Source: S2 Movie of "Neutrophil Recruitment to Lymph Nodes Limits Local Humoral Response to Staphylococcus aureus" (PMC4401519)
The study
The authors use intravital two-photon microscopy of the inguinal lymph node in living mice to follow neutrophils and B cells after local injection of adjuvant or Staphylococcus aureus, and ask whether neutrophils affect the antibody response.

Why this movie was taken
To look at neutrophils in relation to B cell follicles when there is a local injury. A spot inside a follicle of a LysM-GFP mouse was damaged with the two-photon laser (50% power, zoom 25, 3 s). The related still figure calls the node naïve (not immunized). Green: LysM-GFP, strong in neutrophils, weaker in other myeloid cells. Red: B cells transferred the day before to outline follicles. Gray: blood vessels (intravenous Evans Blue). Pink: laser-damaged site. Blue: collagen (second harmonic). Single panel; Z = 50 µm, one stack every 12 s. Scale bar 50 µm. The printed clock runs from 0 to about 29 min 48 s, although the caption says 60 min of imaging.

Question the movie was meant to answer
How do neutrophils behave after a local laser injury inside a B cell follicle?

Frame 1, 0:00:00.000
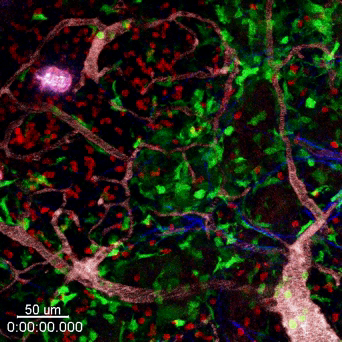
This lymph node is divided into compartments: B cells normally crawl through the follicle on a stromal network, while blood vessels deliver leukocytes and macrophages sit mostly around the follicle and in the medulla. The transferred B cells are scattered most densely around the injury and mark the follicle. LysM-GFP cells are sparse there but crowd the neighbouring territory, which is probably interfollicular or medullary, along with collagen strands.

LysM-GFP marks more than one cell type. The bright, compact cells are probably neutrophils, whereas the dimmer, broad or branched ones are more likely macrophages or other myeloid cells. Several rounded GFP cells overlie the large vessel and may be leukocytes in the blood, although the depth projection cannot prove they are inside it.

The laser has killed or disrupted a patch about 30 µm across, a sterile wound set between small vessels. In other tissues, dying cells release signals such as ATP that draw in neutrophils, which then amplify the call with LTB4. The experiment asks whether neutrophils will enter a follicle they normally seldom occupy. At clock zero the response has not visibly begun: no GFP cells ring the wound, and the nearest lie along adjacent vessels, some stretched against the vessel wall.

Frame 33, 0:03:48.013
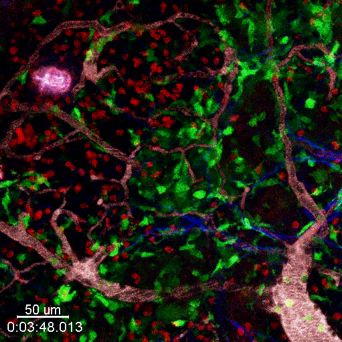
The first response appears at the vessels rather than inside the wound. In the venule beside the injury, LysM-GFP cells that began near its upper bend have become a string along the segment facing the damage. The leading signal advanced about 20 µm in under four minutes, if it is the same cell. That is crawling speed, far slower than free blood flow, so these are probably neutrophils adhering to the endothelium, perhaps held by integrins. The projection cannot show whether they are inside the lumen or just outside it.

On the vessel below the wound, a GFP cell now bulges from the wall into the follicle where only flattened cells lay before. It may be emigrating, or a perivascular cell rounding up. A branched cell nearby has shortened its long process.

No GFP ring surrounds the wound yet, and many distant GFP cells have stayed put, so the early activity may be local. B cells keep shuffling through the follicle without clearly converging on the damage.

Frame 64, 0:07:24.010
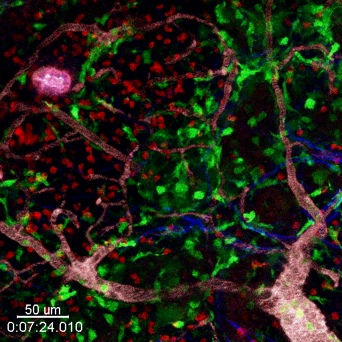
The LysM-GFP cells in the venule beside the wound have crawled farther down, and their leading edge now lies within roughly 10 µm of the damage. It advanced about 20 µm over these 3.6 minutes, or 5–6 µm/min, consistent with neutrophils crawling on or along endothelium toward the wound.

Some cells may already be leaving the blood. From about 4:40 a second file of elongated GFP cells appeared along the outer side of the venule's bend, on the wall facing away from the wound, beyond the Evans Blue outline. The leading cells also came to bulge past the wound-facing wall. By now about half of the GFP signal around the venule lies outside its original course. Neutrophils crawling just beneath the endothelium or along pericytes, as in other inflamed venules (PMC9672103), would look like this, although a depth projection cannot prove exit.

The plasma-filled lower segment kept its dye until the GFP cells reached it and is now nearly empty of Evans Blue. Packed cells may be displacing plasma, or the vessel may be constricting, clotting or slipping out of focus.

Near the wound, slender GFP cells also lie along small vessels. The cell bulging from the lower vessel has hardly moved, which weakens the emigration reading for that cell and favours a resident perivascular one. The wound still has no GFP ring, and B cells show no convergence.

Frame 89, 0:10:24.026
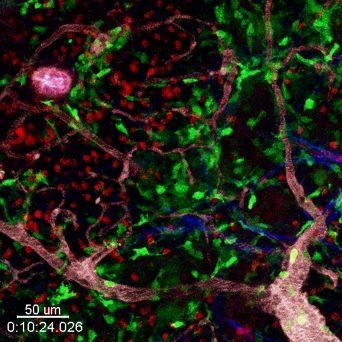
More of the LysM-GFP cells beside the wound now appear to lie outside the venule. They kept filing down its course and by about 9 minutes had reached the wound's flank. The smooth column then broke into separate, irregular cells, and about two thirds of the GFP signal around the venule now lies beyond its original outline. That fits neutrophils crossing the wall into the follicle, though a depth projection cannot prove it.

The foremost lie within about 5 µm of the damage, but no ring or invasion is visible. One compact cell budded from the column at about 8 minutes and settled in the mouth of the venule's capillary side branch, farther from the wound, so not every cell is heading for the damage.

At the venule's upper bend, a plasma-filled core persists with GFP cells flanking it, while the segment below stays nearly empty of Evans Blue, which may mean impeded flow downstream.

The bulging cell below the wound has stretched along its vessel and remains anchored, so it could still be a perivascular cell. Far away, a GFP cell in the large vein creeps at roughly 8 µm/min, consistent with adhesion to endothelium, so crawling alone is not evidence of wound recruitment. B cells still do not converge.

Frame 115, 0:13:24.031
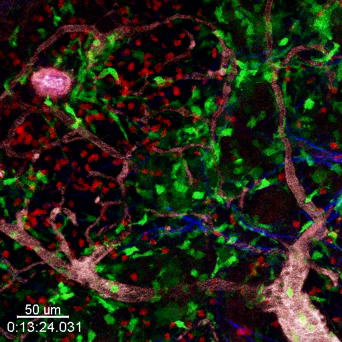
The wound is now drawing LysM-GFP cells from more than one direction, although none has visibly entered it. On the edge opposite the lower vessel, a small GFP cell crossed about 20 µm of follicle in roughly two minutes and has stopped about 5 µm short of the damage. At about 10 µm/min through tissue packed with B cells, it behaves like a neutrophil homing on the wound. A cell at the lower edge has become compact and now abuts the damage. A more distant GFP cell crept along a small vessel, then covered about 20 µm toward the wound in the last minute, roughly a fivefold acceleration.

Not every cell is homing. The compact cell in the venule's capillary side branch has stretched into an arch about 30 µm long by extending its far end along that capillary, away from the wound, while its wound-facing end gained nothing. It is probably crawling within or against the capillary, and nothing in its movement yet shows attraction to the damage.

Beside the wound, the separate GFP cells have merged into a denser mesh, still about 5 µm short of the damage and probably fed by the venule, whose plasma core has shrunk at the bend, although focus may contribute. The cells on the lower vessel remain anchored, and B cells still do not converge.

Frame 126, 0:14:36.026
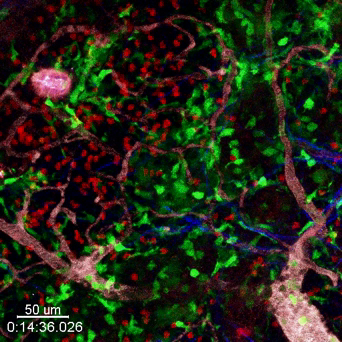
LysM-GFP cells now touch the damage at its rim. The small cell that crossed the follicle has reached the edge opposite the lower vessel, the compact cell still abuts the lower edge, and other GFP cells lie against the damage where a capillary passes it. GFP occupies roughly a third of the wound's perimeter, where there was none at 7:24, but it forms short separate contacts, and there is no clear entry.

On the venule side, a nearly continuous GFP bridge now runs from the venule's bend to within a few micrometres of the damage. The arched cell in the side capillary has turned back: its far end withdrew by about 10 µm while its wound-facing end began to advance, and Evans Blue reappeared in the capillary behind it. That places it in or tightly against the capillary and shows it moving toward the wound for the first time. In zebrafish, neutrophils touching necrotic tissue begin making attractant (PMC7372224), so new contacts could have turned it, but no signal is visible here.

Far from the injury, GFP cells have gathered along the lower wall of a large vessel at its confluence, one of them sliding along the wall while others held still, as rolling or adhering leukocytes would. Vessels elsewhere have faded or appeared, so the imaged depth probably shifted too. That weakens my earlier inference of impeded flow in the venule. B cells still do not converge.

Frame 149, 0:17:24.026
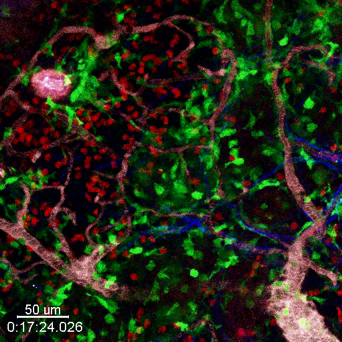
A LysM-GFP cell now clearly overlaps the damage, on the side facing the venule. A thin GFP process reached that edge from about 15 minutes, and over roughly the next two minutes it thickened into a compact, cell-sized signal reaching about 6 µm inside the rim. This looks like a neutrophil probing with its leading edge and then pulling its body forward, though in a depth projection it could lie just above or below the wound. GFP contacts have also spread to more than half of the wound's perimeter, so cells are meeting the damage from several sides.

Behind the venule-facing edge, the bridge has condensed into a dense cluster that the returning cell from the side capillary joined within about a minute. In other tissues, neutrophils at a wound release LTB4 that draws in more, so relayed attraction is plausible but not shown here. Most of the cluster still abuts the damage rather than entering it.

Evans Blue again fills the venule's bend, so the earlier shrinkage there was not lasting occlusion and was probably partly focus. The cells below the wound extend and retract processes without leaving their vessel. A loose group of B cells has thickened beside that vessel's junction, tens of micrometres from the damage, but B cells do not converge on the wound itself.

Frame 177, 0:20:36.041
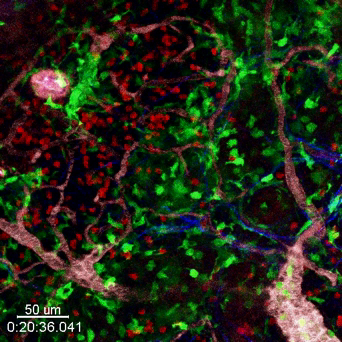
A LysM-GFP cell, probably the neutrophil seen over the venule-facing edge, now appears to be working a little deeper into the damage. Its signal shifted about 4 µm toward the centre in three minutes, so that its inner border lies about 10 µm inside the rim. That is far slower than the earlier approach, as might be expected of a cell working through debris or engulfing it, though it could still be gliding above or below the wound. It also now merges with GFP along the edge opposite the lower vessel, so more than one cell may contribute.

Most other cells have not followed inward. Beside the wound they have packed into a column about 60 µm long, whose lower end now abuts the branched cell on the vessel below. That cell stayed anchored as the column reached it.

The column begins where Evans Blue ends at the venule's bend, and some of its cells may still be in or against the vessel. However, it is much wider than the fine branch in which the venule ended near the wound, and almost two thirds of the local GFP signal lies outside the venule's original course. That favours cells packed mainly in the follicle, although depth shifts limit the comparison. B cells still do not converge on the wound.

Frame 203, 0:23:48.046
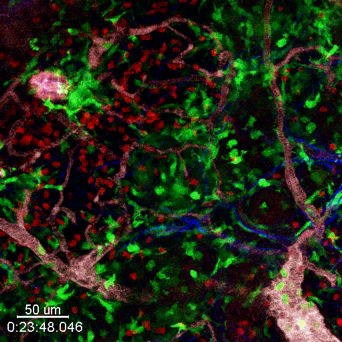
The LysM-GFP cells are gathering into a compact cluster against the wound, as swarming neutrophils do in other tissues. The column's rear drew in from the venule's bend while its front stayed beside the damage, shortening it from about 60 to 40 µm and broadening it near the wound. Most of this happened after about 22 minutes. Continued crawling by the rearmost cells with little replacement from the venule would explain it; relayed LTB4 signalling is possible but not visible.

Evans Blue now reaches roughly 15–20 µm farther down the venule, into space the column covered. Plasma may be refilling a segment the cells vacated, which argues against a lasting plug, although a depth shift could contribute.

The cell I described as pushing inward has gained no ground: its signal now lies nearer the edge, among patches that almost join the cluster. That weakens the invasion reading and favours probing or feeding at the margin. The cell below stays anchored, touching the cluster with its processes, and B cells still do not converge.

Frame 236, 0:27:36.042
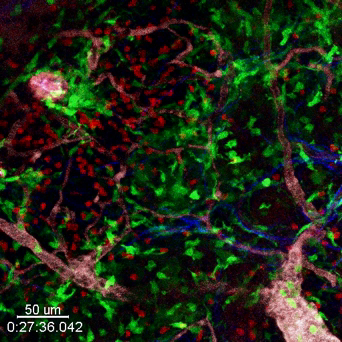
The response has shifted from gathering cells to holding them: the main LysM-GFP cluster stays packed against the venule-facing side of the wound without growing or spreading inward. The GFP overlapping the damage gained no depth but slid around the rim toward the lower edge, consistent with neutrophils working along the margin. There, the branched cell's spiky outline has smoothed into a thicker, lobed band. With thinner GFP cells along the opposite edge and beside the neighbouring capillary, GFP now borders roughly four fifths of the wound, leaving a gap on the side away from the cluster.

The link from the lower band to the vessel below has thinned, while fine GFP branches remain on that vessel. I may therefore have treated two cells, one mobile and one perivascular, as a single anchored cell.

A rod-shaped GFP cell also travelled about 50 µm along a capillary toward the wound in just over three minutes, roughly 15 µm/min. At first it matched the capillary's width, suggesting a neutrophil crawling inside. It then grew slender and dimmer and stretched its tip to the junction of the vessel below the wound, where it remains visible, so it is still approaching. B cells still do not converge.

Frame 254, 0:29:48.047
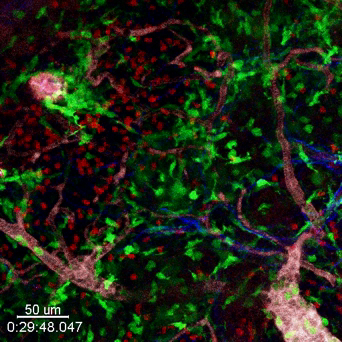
The swarm-like LysM-GFP cluster is holding at the wound's margin as the movie ends. Cells still pack its venule-facing side and hug most of its rim, with short processes but no clear advance into the centre. Several elongated GFP cells trail from the cluster into the follicle, roughly aligned with it. They could be late arrivals, but their net movement is too small to tell.

The slender cell that had crawled along the capillary reached the junction of the vessel below the wound. Over about a minute its body flowed forward into a compact shape beside the fine branches there, as a neutrophil does when it halts and draws in its rear. It stayed at the vessel, so recruitment by this route had not reached the damage when imaging stopped.

The damage signal has dimmed and lost about a sixth of its outlined area since the start, mostly in the last several minutes and beside the cluster. The cells may be clearing or covering debris, but bleaching or a depth shift could do the same.

Evans Blue now runs from the venule into the winding capillary, further weakening the idea of a lasting plug. B cells never visibly converged; fewer lie close to the wound than at the start, partly because GFP cells cover the space and the depth drifted. The movie therefore supports recruitment of GFP cells, probably neutrophils, into the injured follicle within half an hour, partly along a venule. It does not prove their exit route, the signal, or their later fate.

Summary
In this node, vessels deliver leukocytes, B cells move through the follicle, and LysM-GFP cells mostly occupy neighbouring territory. At clock zero the laser wound had no surrounding GFP cells. By 3:48, GFP cells, probably neutrophils, were strung along the adjacent venule. They advanced at about 5–6 µm/min and reached the wound's flank by about 9–10 minutes. From about 4:40 some already lay outside the venule's plasma outline, and by 10:24 about two thirds of the local GFP signal did. By 13:24 others were approaching from different sides, and by 14:36 GFP touched about a third of the wound's rim. A cell overlapped the venule-facing edge by 17:24 and reached about 10 µm in by 20:36, but went no deeper. The cells beside the venule packed into a column at 20:36, then a compact cluster by 23:48, which held until 29:48 while thinner contacts bordered about four fifths of the rim. The centre was not clearly invaded. Dying cells probably supplied the first attractant and neutrophil LTB4 may have amplified it, as in other tissues, but neither signal was visible. B cells kept moving without visibly converging. Evans Blue left and later re-entered the venule, partly through depth shifts.

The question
LysM-GFP cells, probably neutrophils, move toward the injury within minutes, gather beside it and form a swarm-like cluster at its edge. Frames 0:00 and 3:48 show the start, 7:24 and 10:24 the spread beyond the venule, 13:24 and 14:36 first contact, 17:24 overlap with the damage, and 23:48 to 29:48 the clustering and holding. The movie answers the question partly. Directed accumulation in the follicle is clear, but LysM-GFP also marks other myeloid cells, and depth projection leaves vessel exit and wound entry unproven. There is no undamaged control follicle here, only one wound, and the printed clock ends near 30 minutes, so reproducibility, resolution and any effect on B cell function remain unknown.

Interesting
First, GFP cells border most of the wound, yet the dense cluster stays on the venule side and stalls at the margin. The venule may set the direction of supply, or debris and resident macrophages may limit access. The asymmetry in bulk is clear, its cause is not. Lesions placed at different distances from venules, with macrophage labelling or depletion and full 3D views, would separate these.

Second, Evans Blue retreats from the venule as GFP cells accumulate and returns as the column shortens. Crawling cells may transiently displace plasma or slow flow. Confidence is low because the depth drifted. Drift-corrected stacks with an endothelial label and flowing beads would test it, and would also show where cells exit.

Third, behaviour changed around the time of first contact. A cell extending along a side capillary away from the wound turned back at about 14 minutes, and a distant cell sped up from about 4 to 20 µm/min just before 13:24. In zebrafish, neutrophils touching necrotic tissue start producing attractant that recruits others (PMC7372224), so contact may have broadcast a new signal. Confidence is low: these are two cells, and the distant one accelerated at about the same time as the first contacts, not clearly after them. Tracking many cells around many wounds, with neutrophil calcium imaging and LTB4 receptor blockade, would test it.

